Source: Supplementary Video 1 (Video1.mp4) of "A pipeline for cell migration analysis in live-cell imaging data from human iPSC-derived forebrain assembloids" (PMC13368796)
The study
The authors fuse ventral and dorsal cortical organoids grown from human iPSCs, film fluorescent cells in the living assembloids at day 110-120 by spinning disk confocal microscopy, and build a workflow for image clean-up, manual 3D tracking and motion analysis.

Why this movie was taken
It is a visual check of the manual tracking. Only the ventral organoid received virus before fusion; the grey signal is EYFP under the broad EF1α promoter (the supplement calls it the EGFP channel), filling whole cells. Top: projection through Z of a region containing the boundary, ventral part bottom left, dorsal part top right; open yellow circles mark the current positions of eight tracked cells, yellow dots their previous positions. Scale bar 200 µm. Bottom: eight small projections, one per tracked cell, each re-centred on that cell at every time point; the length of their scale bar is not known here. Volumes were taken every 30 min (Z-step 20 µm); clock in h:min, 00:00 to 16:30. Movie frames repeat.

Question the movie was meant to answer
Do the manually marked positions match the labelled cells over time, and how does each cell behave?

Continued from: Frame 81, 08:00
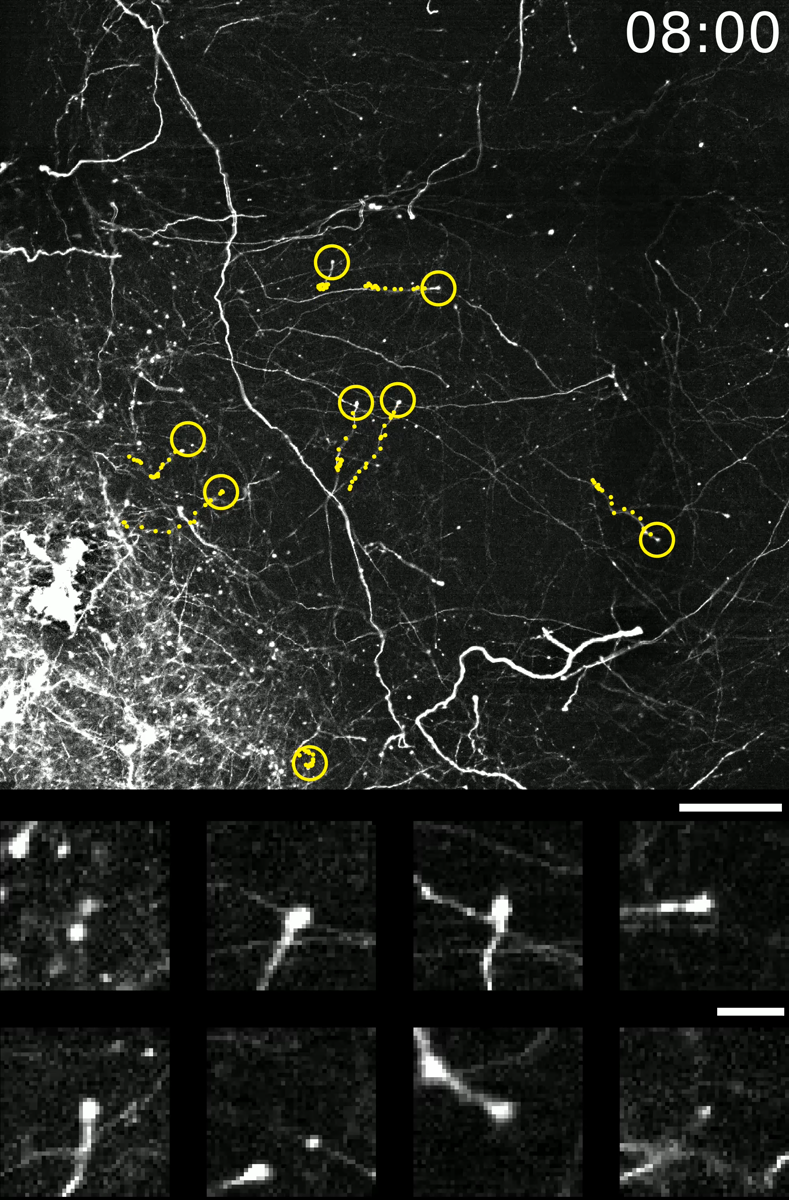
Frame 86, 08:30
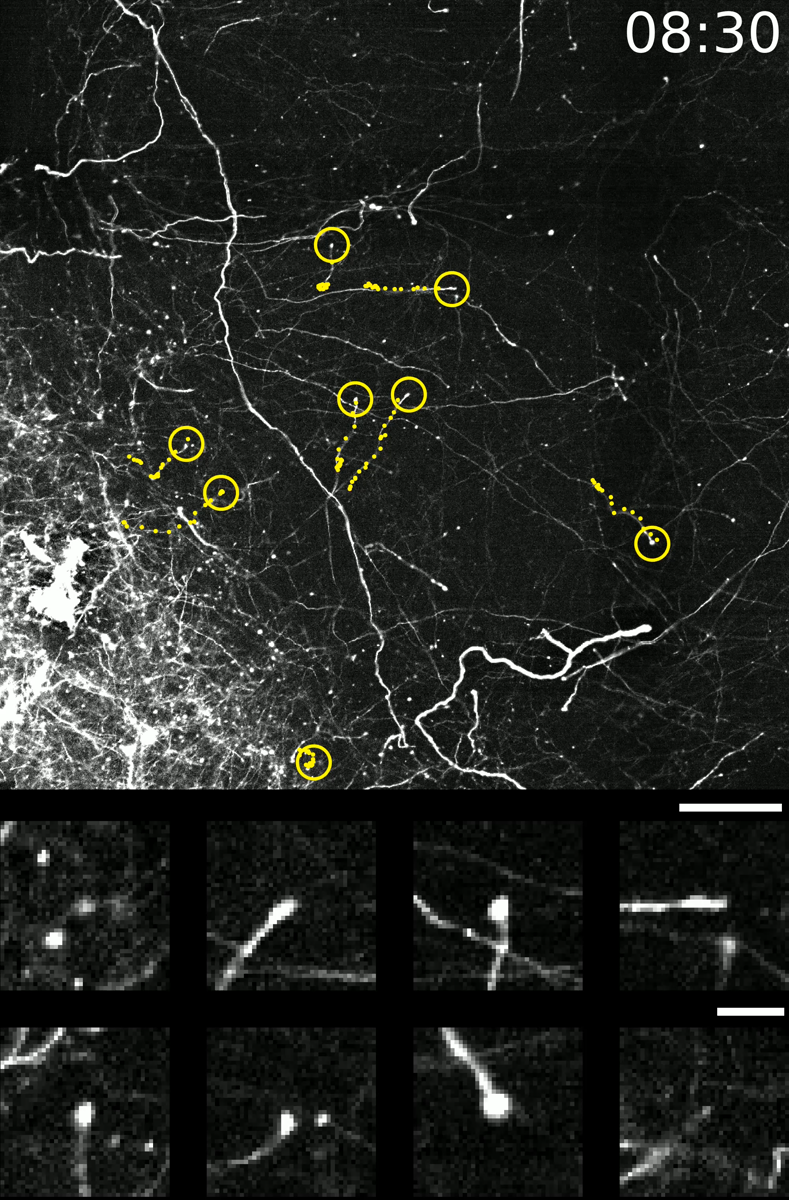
The farthest dorsal object changed form instead of advancing: its separate tip and rear swelling gave way to one large, bright bulb on a thick stalk, about 12 µm back and to the side of the last position. The swelling may have moved forward as the tip withdrew, as a soma entering its leading process would. A growth cone pulling back and re-forming its bulb could look the same, and no nucleus is resolved.

Elsewhere, tips kept extending at unequal rates. The long-idle tip advanced about 33 µm with its bulb leading, now a genuine step. The bright-tipped object added nearly 30 µm and its faster neighbour beside the thick process about 24 µm, both becoming slender, so advance does not require a bulb. The adjacent tip kept its bulb but slowed to about 7 µm, and the thickest process grew about 20 µm.

At the ventral edge, a brighter spot with a trailing stalk nearly caught up with the weaker spot, and the marker now sits on it; the 10 µm backward step probably reflects this switch. The stopped neighbour faded.

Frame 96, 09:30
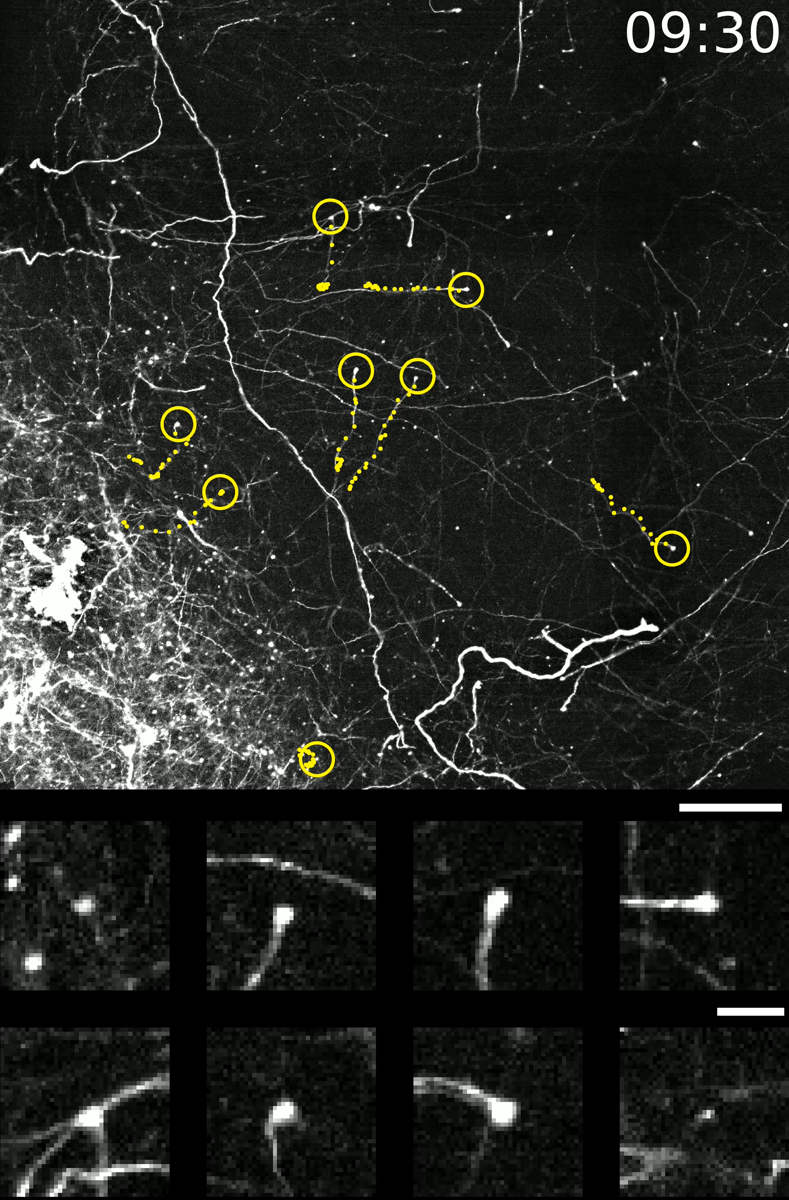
Most tracked objects are still advancing with a bulb at the very front and a stalk lengthening behind. A migrating soma would normally have a leading process ahead of it, so this favours growth cones. The farthest dorsal bulb moved about 25 µm and then 15 µm while its stalk bent sharply and partly straightened. That weakens the soma reading from 08:30, although a faint thread beside the bulb keeps its identity open.

The long-idle tip advanced about 35 µm, then roughly 20 µm as it reached a bundle of brighter neurites. It may be slowing on contact, but depth is unresolved. Beside the thick process, one tip dropped from about 37 to 20 µm per half hour, while its neighbour held near 20 µm, regained its bulb and veered.

The two opposing dorsal neurites that met around 05:00 have not visibly separated: one still ends in a swelling at the meeting point, and the other's shaft beyond it is thin and dim but remains traceable. It may be thinning, or leaving the focal planes, rather than retracting. At the ventral edge, the stalked spot turned away from its weaker companion; its neighbour stayed put.

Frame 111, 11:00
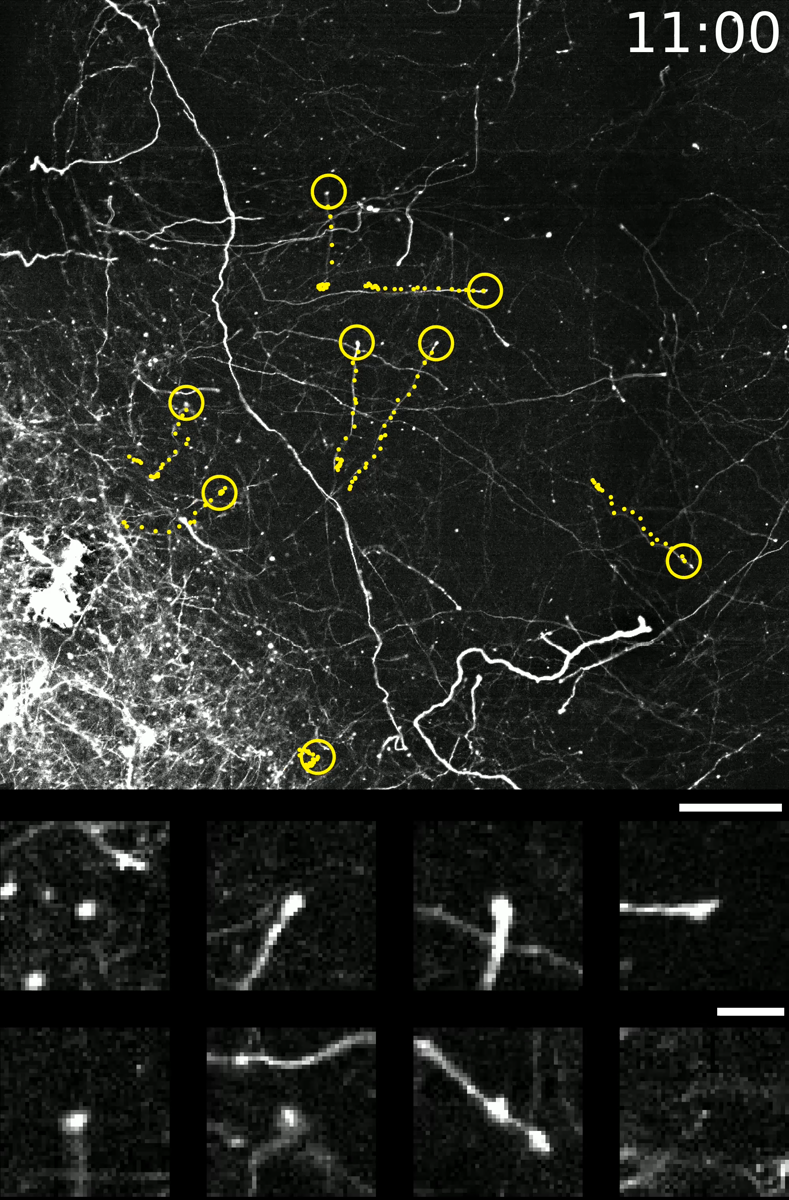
The two tips beside the thick process have each crossed a transverse neurite in turn, one by 10:00 and the other between 10:30 and 11:00. The first slowed after crossing, from about 33 to 18 µm per half hour, while the second kept nearly 20. The long-idle tip slowed to about 5 µm just past the neurite bundle, then moved almost 30 µm. Crossed fibres may briefly hold growth cones, but capture none here.

The farthest dorsal object advanced about 25 µm, then slowed. By 11:00 its bulb had become two: one swelling near the old position, another roughly 20 µm ahead. The marker stayed on the rear one, so that track now understates tip advance. The same arrangement appeared at 08:00; a growth cone leaving a varicosity fits, though a soma behind its leading process remains possible.

An untracked dorsal end extended about 60 µm. At the ventral edge, the stalked spot kept moving but dimmed, while its neighbour vanished beneath a stationary marker.

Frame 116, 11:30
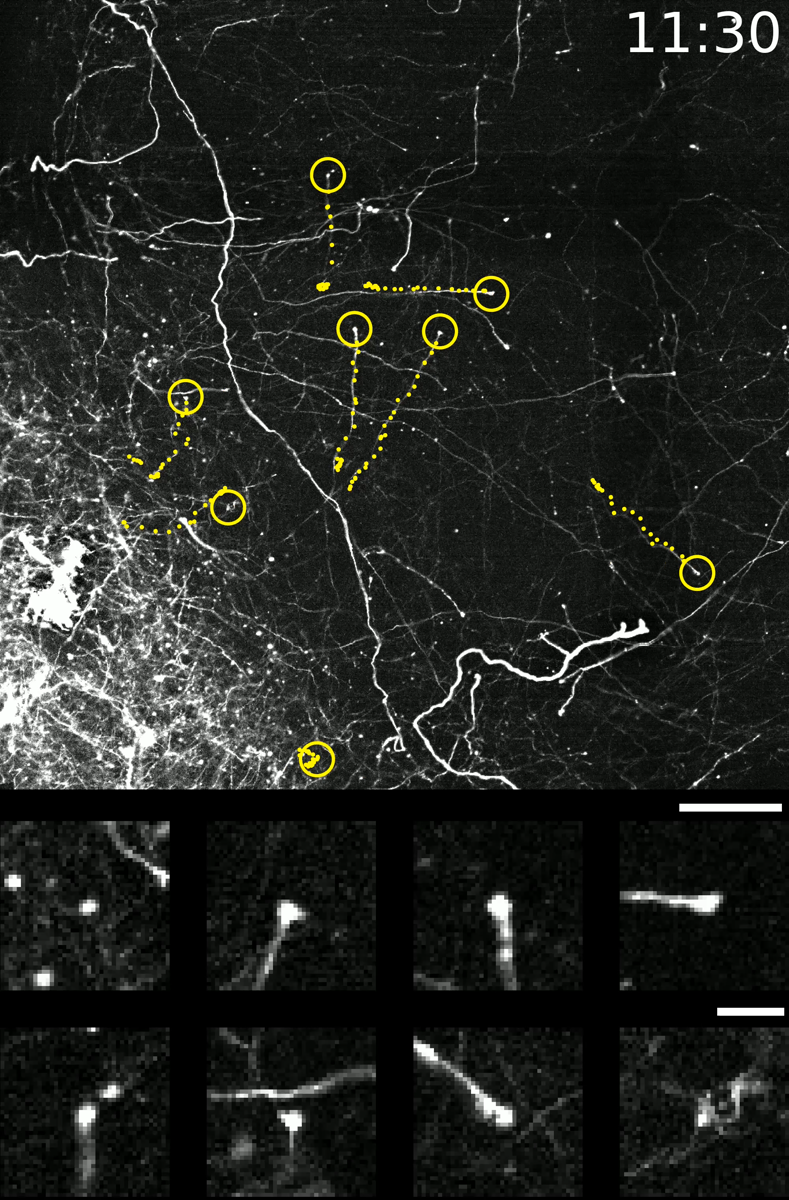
The tips beside the thick process keep growing, by about 25–28 µm each. The one that just crossed the transverse neurite has left it behind, and its neighbour's bulb has broadened into a wedge, perhaps a growth cone spreading its actin edge. The long-idle tip advanced about 33 µm; a second bright spot now lies just ahead and to one side, either a new side extension or a passing neighbour. The bright-tipped object slowed to about 14 µm as its end rounded.

The farthest dorsal object again shows a single elongated bulb. Its marker moved about 36 µm, but the front swelling was already some 20 µm ahead, so the tip probably gained only about 15 µm. The rear swelling either caught up, as a soma or moving varicosity might, or dispersed.

At the ventral edge, the stalked spot nears a crossing neurite. Its neighbour's 33 µm step is probably a target switch: the looped structure now marked was already there at 11:00.

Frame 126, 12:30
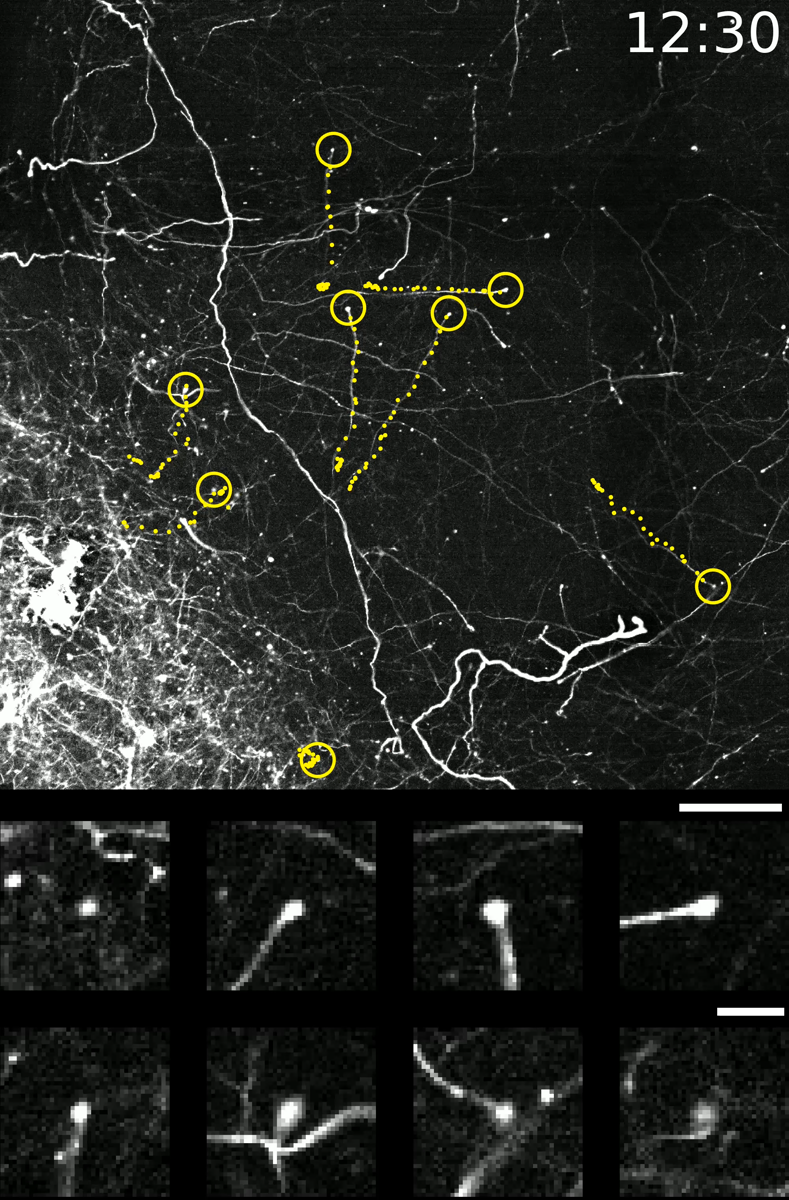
A tip and the fibre it crosses may now be affecting each other. At the ventral edge, the stalked bulb passed the transverse neurite by 12:00, advancing about 20 µm, then sat back about 8 µm and enlarged. The neurite already sagged gently here before contact; the sag sharpened into a V at the crossing and deepened by only a few micrometres. Meanwhile the crossed neurite's own free end, which had been advancing, drew back roughly 20 µm or faded. Adhesion with tension along the stalk could bend it, but so could its own withdrawal; depth is unresolved and actual contact is unproven.

Beside the thick process, one tip slowed sharply, from about 30 to 9 µm per half hour, while its neighbour held about 20. The long-idle tip sped up from about 16 to 36 µm and left behind the bright spot that lay ahead, so that was a stationary neighbour, not its own side extension.

The farthest dorsal bulb advanced about 40 µm in the hour and meets a long oblique neurite, with a smaller bulb and a curved stalk; it may yet cross or follow it. The other ventral-edge marker stepped back nearly 40 µm to a different object, supporting the suspected target switch at 11:30.

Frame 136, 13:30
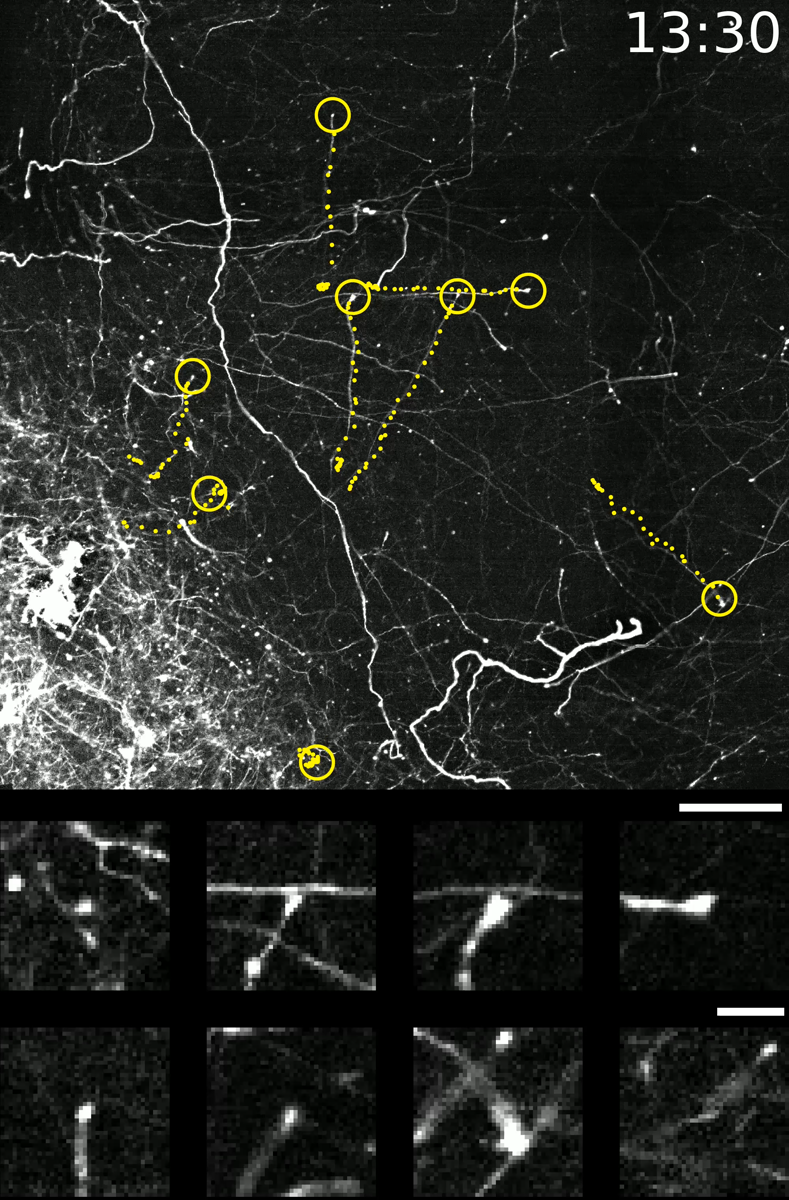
Two growing tips beside the thick process now meet a third tip's trail: both reach the transverse neurite that appears to be the bright-tipped object's shaft. One crossed a diagonal fibre after 13:00, advancing about 21 µm and leaving a swelling near its old position; a growth cone shedding a varicosity fits, though a lagging soma is not excluded. Its neighbour sped up from about 8 to 14 µm and broadened against the shaft. Contact in depth is unproven, and whether they cross or follow it is not yet visible.

At the ventral edge, the stalked bulb pulled clear, advancing about 12 then 17 µm, while the V in the crossed neurite softened back to a shallow sag. Release of a brief adhesion would explain this, but that neurite's free end also drew back or faded by a further 25–30 µm, so its own shortening may be the cause.

The farthest dorsal tip crossed the oblique neurite by 13:00; its bulb then brightened beside another fibre, about 14 µm ahead of a marker that had nearly stopped. The unobstructed long-idle tip was fastest, at about 30–37 µm per half hour. The other ventral-edge target changed appearance again, so that track shows no reliable movement.

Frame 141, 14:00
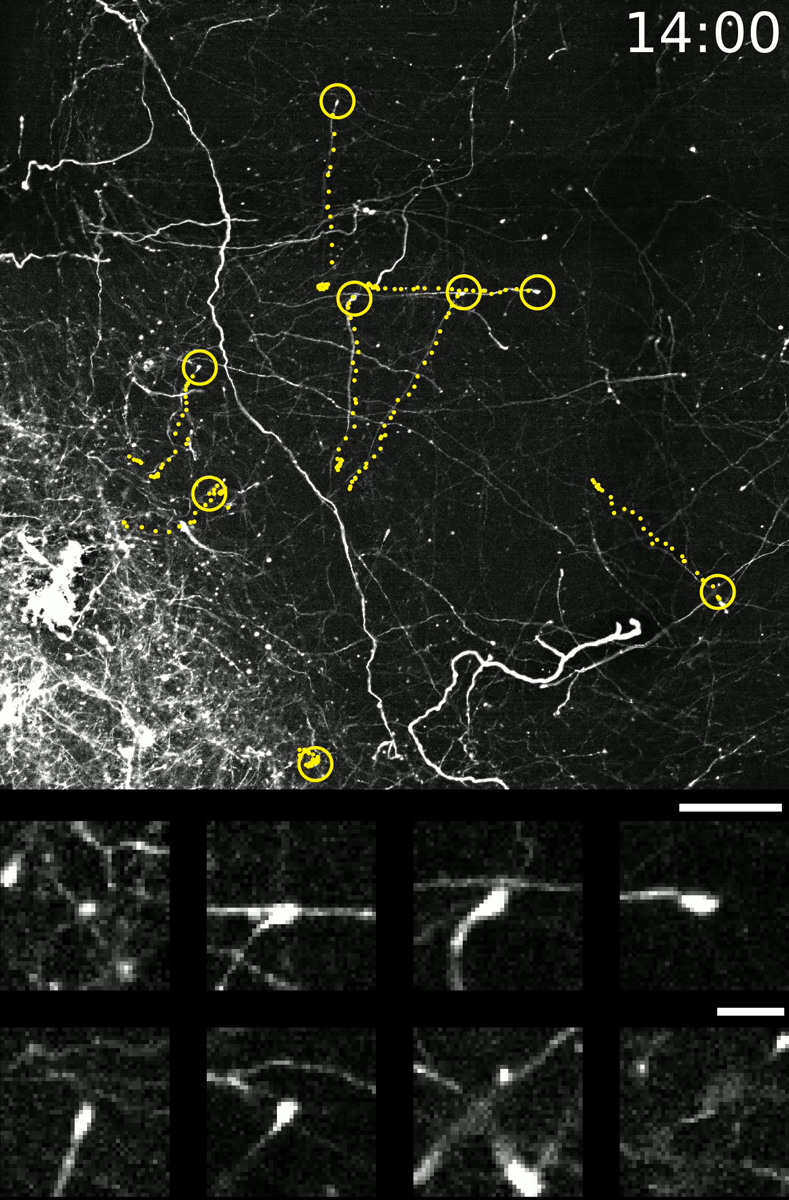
The two tips that met the bright-tipped object's shaft are now responding to it. One moved about 14 µm, and its bulb has swung round to lie along the shaft, as a growth cone would when it adheres to an axon and starts to follow it. Crossing at another depth remains possible, since the overlap is seen in projection. Its neighbour slowed to about 5 µm, still touching the shaft, with its stalk curved and its tip tilting the same way, so it may be stalling before turning. The bright-tipped object itself kept about 18 µm and rounded up.

Growth elsewhere continued: the long-idle tip added about 30 µm, and the stalked ventral-edge bulb about 22 µm, now with a curved neurite ahead of it. The farthest dorsal marker stepped back about 14 µm toward the fibre crossing, but the process did the opposite: its bulb lengthened and put out a new front roughly 17 µm ahead, so the tip is still growing and its marker no longer follows it. The other ventral-edge marker did not move, though its surroundings changed again.

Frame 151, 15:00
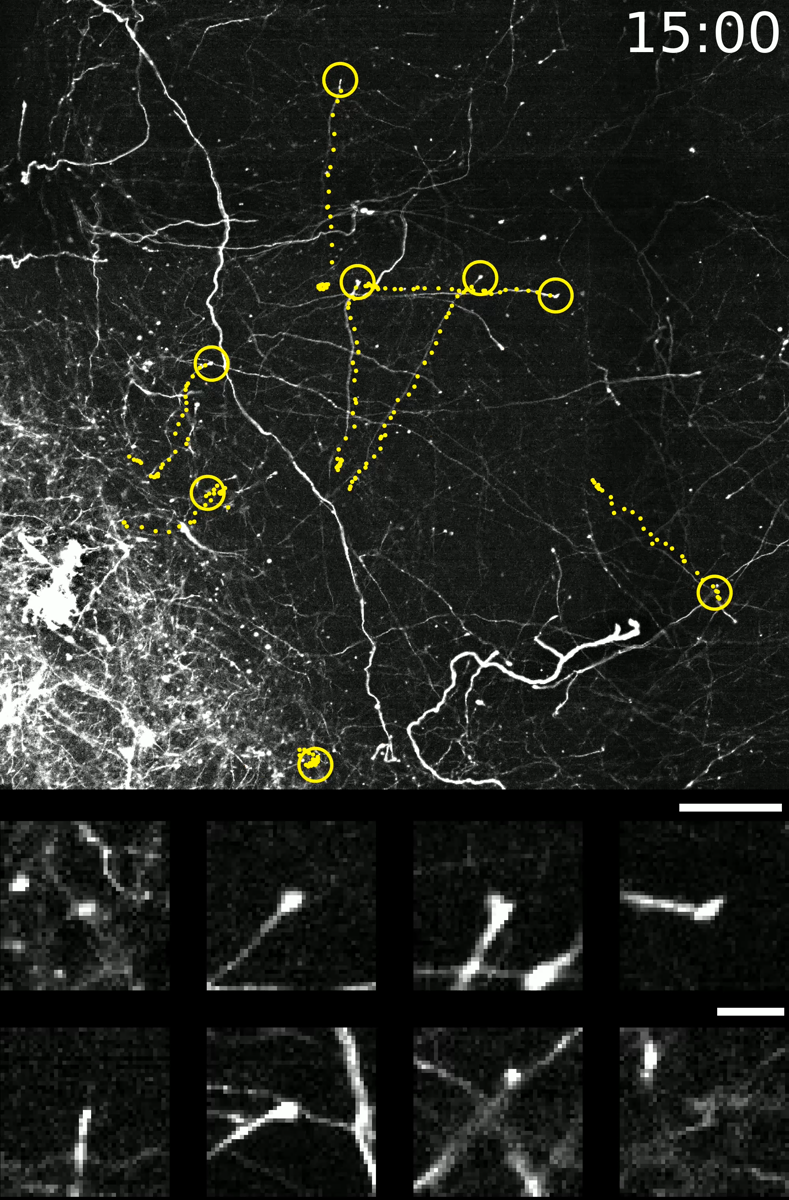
The two tips that touched the bright-tipped object's shaft have crossed it, so my 14:00 reading of following or stalling was wrong. By 14:30 both bulbs lay beyond the shaft with stalks passing across it. One gained roughly 20 µm per half hour; the other about 20 and then 12 µm, spreading into a small wedge, as a growth cone can when probing new territory. Their brief alignment could reflect weak adhesion that forward growth overcame, or paths at different depths.

The stalked ventral-edge bulb instead turned sideways, covering about 25 µm in the hour. By 15:00 it seems to merge with the curved neurite, which leads toward the long, thick process. This may be adhesion and following, though overlap in projection is again possible.

The bright-tipped object slowed from about 26 to 10 µm as its tip bent, perhaps starting to turn. The long-idle tip kept just over 20 µm and narrowed. The farthest dorsal tip advanced about 11 and then 14 µm along its earlier heading, its bulb now outside the close-up; its marker stayed behind at the fibre crossing, so the pause in that track is a tracking error rather than a stalled growth cone. The other two tracked positions barely changed.

